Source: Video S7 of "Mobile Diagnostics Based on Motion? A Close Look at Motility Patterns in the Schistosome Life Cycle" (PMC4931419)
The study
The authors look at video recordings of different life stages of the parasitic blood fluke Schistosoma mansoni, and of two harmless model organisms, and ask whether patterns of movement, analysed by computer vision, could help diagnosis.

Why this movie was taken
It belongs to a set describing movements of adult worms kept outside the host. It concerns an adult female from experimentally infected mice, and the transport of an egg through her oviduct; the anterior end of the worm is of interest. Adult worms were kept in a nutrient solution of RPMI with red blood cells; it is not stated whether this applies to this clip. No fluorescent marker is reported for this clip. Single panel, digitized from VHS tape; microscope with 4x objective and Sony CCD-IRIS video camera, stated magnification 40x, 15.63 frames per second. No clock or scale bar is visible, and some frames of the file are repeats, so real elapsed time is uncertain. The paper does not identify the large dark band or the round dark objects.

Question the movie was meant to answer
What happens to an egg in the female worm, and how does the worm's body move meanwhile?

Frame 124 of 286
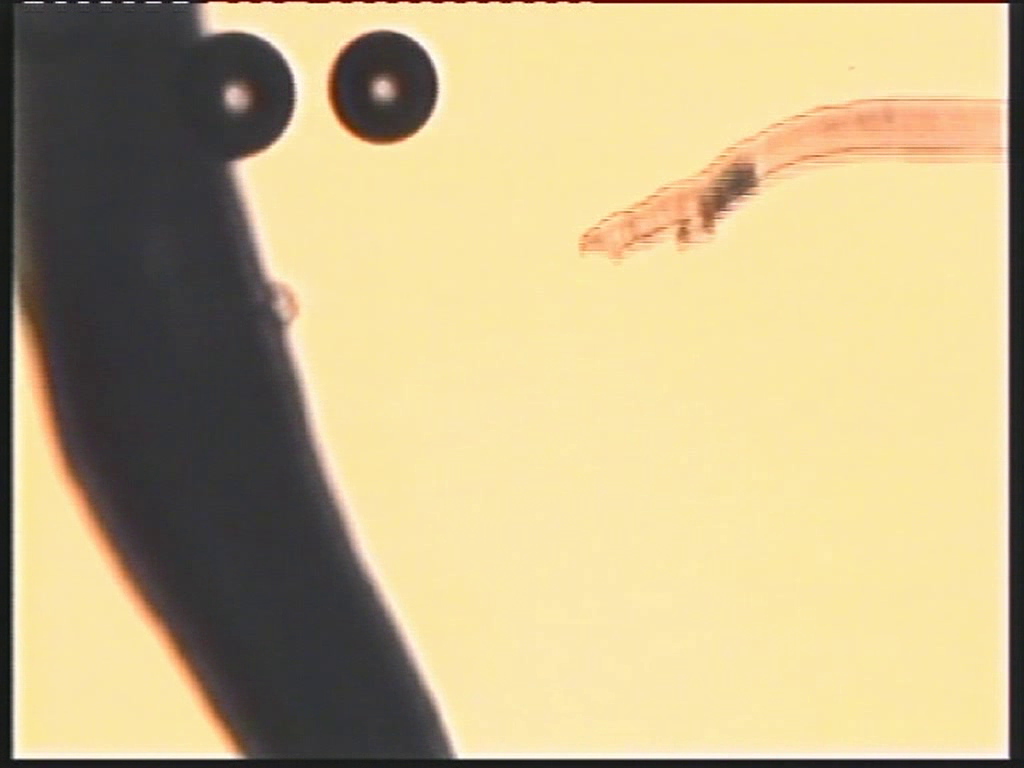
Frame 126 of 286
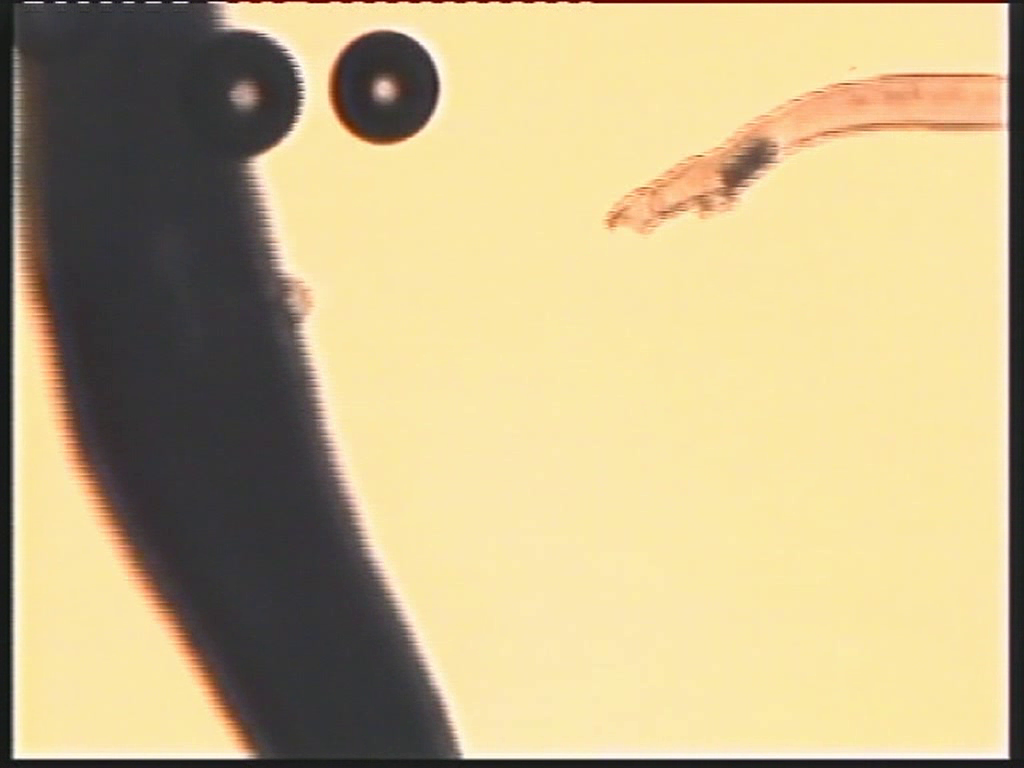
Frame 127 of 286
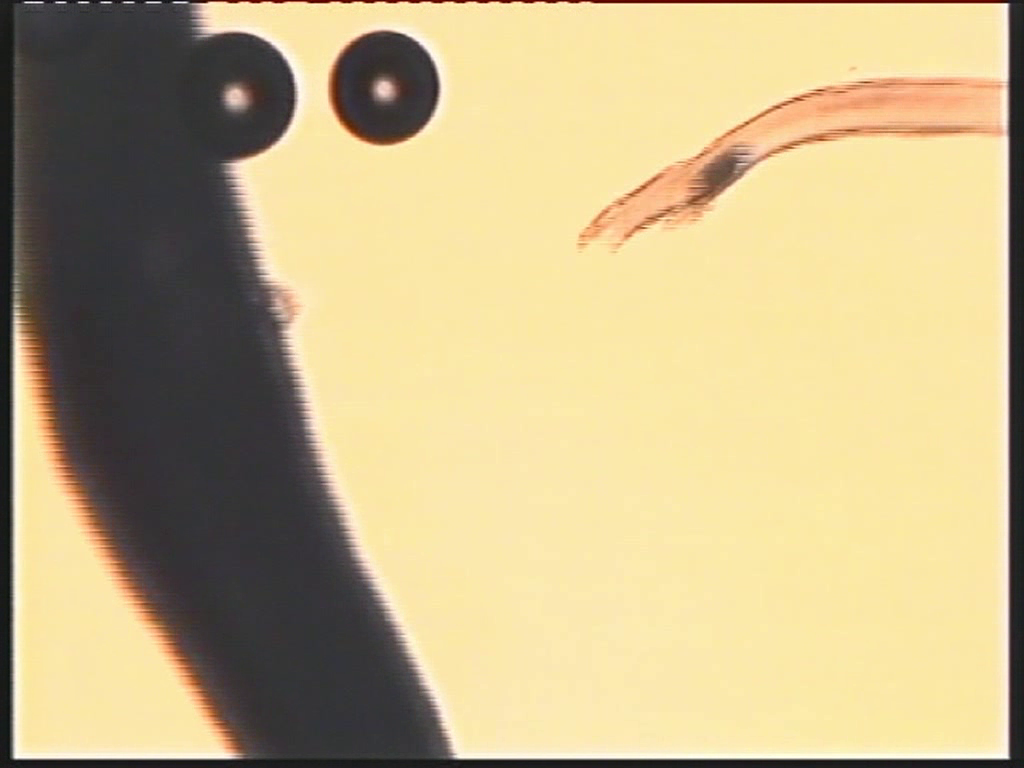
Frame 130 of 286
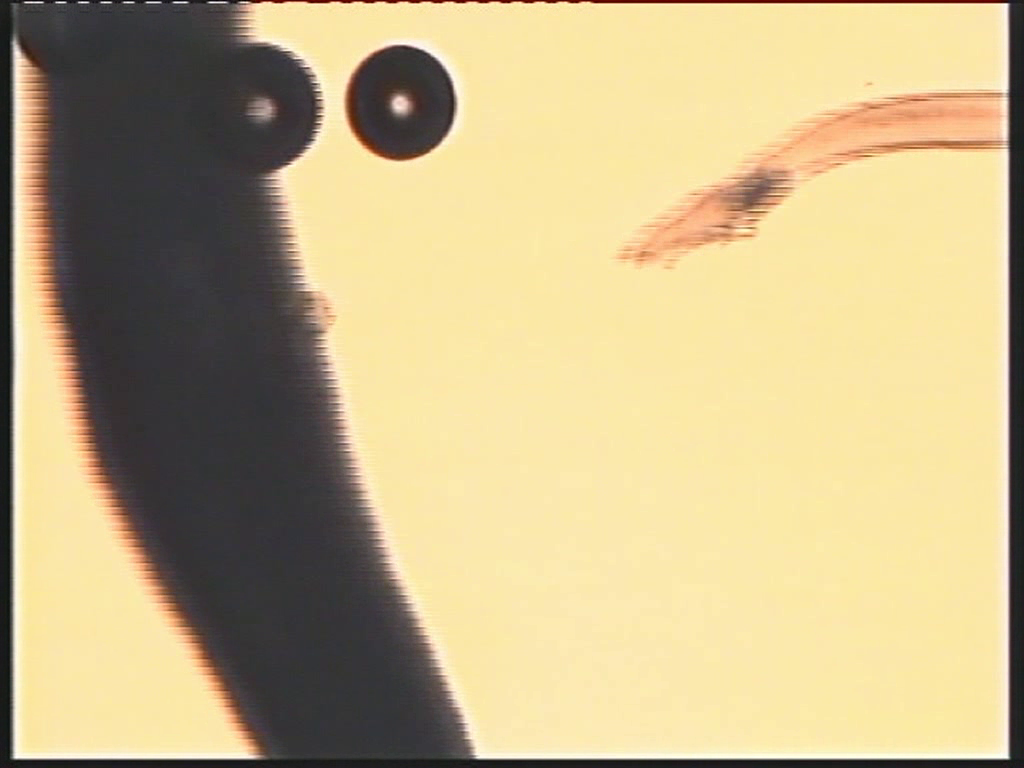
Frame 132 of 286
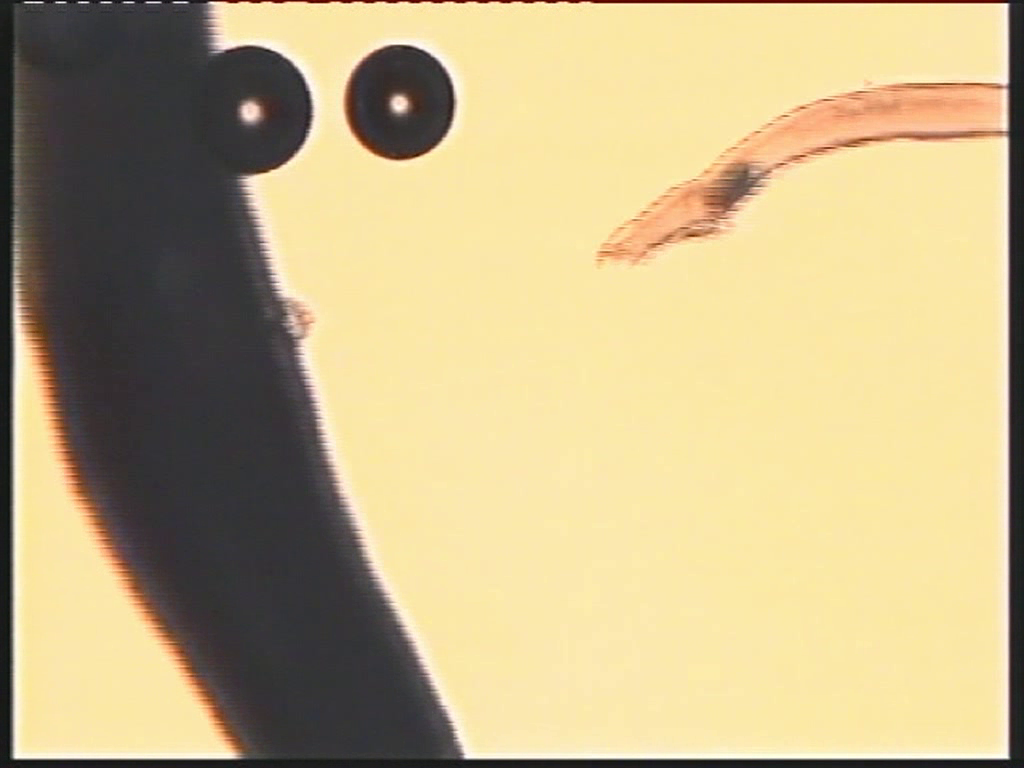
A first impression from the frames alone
The egg advances steadily, waits behind the ventral sucker, then emerges quickly. Seen: the egg closes on the sucker over about frames 50-124. It then keeps nearly the same distance from the oral tip through about frame 146, and its narrow end juts out around frames 170-180. Established: the female pore opens just behind the ventral sucker. Inference: transport and expulsion may be two separately controlled steps, with a closed pore or terminal sphincter holding the egg until a laying signal. Blur, stage shifts and repeated frames limit the timing, and the wait could simply be mechanical resistance at a narrow opening.

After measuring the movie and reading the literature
A fluke's egg pauses at the exit
In one filmed egg-laying by a blood fluke, the egg moves steadily forward, nearly stops behind the ventral sucker while the front of the worm bends backwards, and juts out only when the bend is about a right angle.

This is one egg in one worm, and no repeat or intervention was available, so the sequence below is seen while its cause is untested.

A female schistosome pushes each egg through a narrow opening just behind her ventral sucker. The first reader saw the egg travel, wait and emerge, and suggested a closed pore awaiting a signal. I straightened the worm along its midline and measured the egg against the mouth end and the sucker.

The wait is there. From about frame 66 to 121 the egg advances at a nearly constant 5.3 px per unique frame. A two-line fit breaks at frame 126 (123.5-126.5), after which it moves about sixfold slower, whether repeated frames are counted or not. From frame 133 to 172 the egg's front stays within about 7 px of the sucker's rear rim. It is not a full stop: the egg creeps on, and its distance to the mouth shrinks faster again over frames 157-170, partly because the head shortens. Absolute time is uncertain, nominally two to three seconds.

Two details of the observation change. The steady run begins later than stated, and the wait lasts to about frame 172 rather than 146. 'Quickly' is only relative: the egg slides out over roughly ten unique frames, near its travelling speed, and its rear stays by the pore until about frame 241.

While the egg waits, the worm bends. The forebody is straight over frames 124-138, then turns dorsally, with a fitted onset at frame 146 (140-152.5), reaching 39 degrees at frame 157 and 94 at 172, when the tip juts out. One result weakens this: bends of up to 24 degrees also occurred while the egg was still far back, so the bend is outside its earlier range only from frame 154. Even so, most of a right angle is reached before clear exit.

The simplest reading, an inference, is an egg wedged at a narrow pore that bending helps to open or align. A sphincter awaiting a signal would look the same, and so would one programme in which arrival triggers the bend. One laying at this resolution cannot choose; no other opened movie shows a laying.

The paper reports transport ending in a 'dorsal nick' as the egg is ejected and lists transport, dorsoflexion and expulsion in that order; its figure is one still. I found no mention of the stall or its timing. Fixed-worm studies show kinase-active circular muscle ringing an egg in the uterus, which fits muscular transport but says nothing of a wait.

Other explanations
1. A terminal sphincter awaiting a laying signal (first reader). For: sharp slowing at the exit and late protrusion. Against: no muscle, closure or signal is visible, and a narrow opening predicts the same plot. About 0.2.
2. One continuous programme in which the egg pushing at the pore triggers the bend, or both follow one timetable. For: the bend starts roughly 20 file frames after the stall. Cannot be separated from the main account with one event. About 0.25.
3. Artefact of stage shifts, repeats or head shortening. Against: measured in the worm's own frame, the break is at frame 126 on either clock, and the egg front stays near the sucker rim. About 0.05.

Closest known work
Nearest: PMC4931419 (source, opened, read in part) - the same event with transport, dorsoflexion and expulsion named. Left as new: the near-stall, its length, and bend onset before exit, in one laying.
PMC3542114 (opened at passages): ring-like active PKA in circular uterine muscle around an egg in passage, only when an egg is present; fixed worms, no timing, no wait at the pore.
PMC4055629 (opened at passages): active PKC and ERK in the uterus around an egg during expulsion, inhibitors cut egg output; no timing of egg movement in the passages read.
PMC7117656 (opened at passages): review of migration and laying sites; passages returned do not describe pore passage.
PMC10918852 (opened at passages): S. japonicum laying medium; passages returned give no egg kinematics.

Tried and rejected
Distance from oral tip alone: misleading before about frame 58, when the tip is hidden by the dark band, and during the wait because the head shortens; the sucker rim was used as well. Midline tracking after about frame 181 jumps across the hairpin bend and was dropped; frame 115 failed (arc 836 px) and was excluded. Blurred frames 22 and 106 gave no egg in the tracker; 123 is a repeat and was not tracked. My first draft put bend onset at 138-145; the fitted onset is 146 (140-152.5), and smaller bends occurred before arrival. It also had the egg leaving contact at 228-236; closer frames put it later. A second laying was sought in S6: none. Ten literature searches gave no kinematic record of schistosome egg release; older, non-open papers could not be checked.

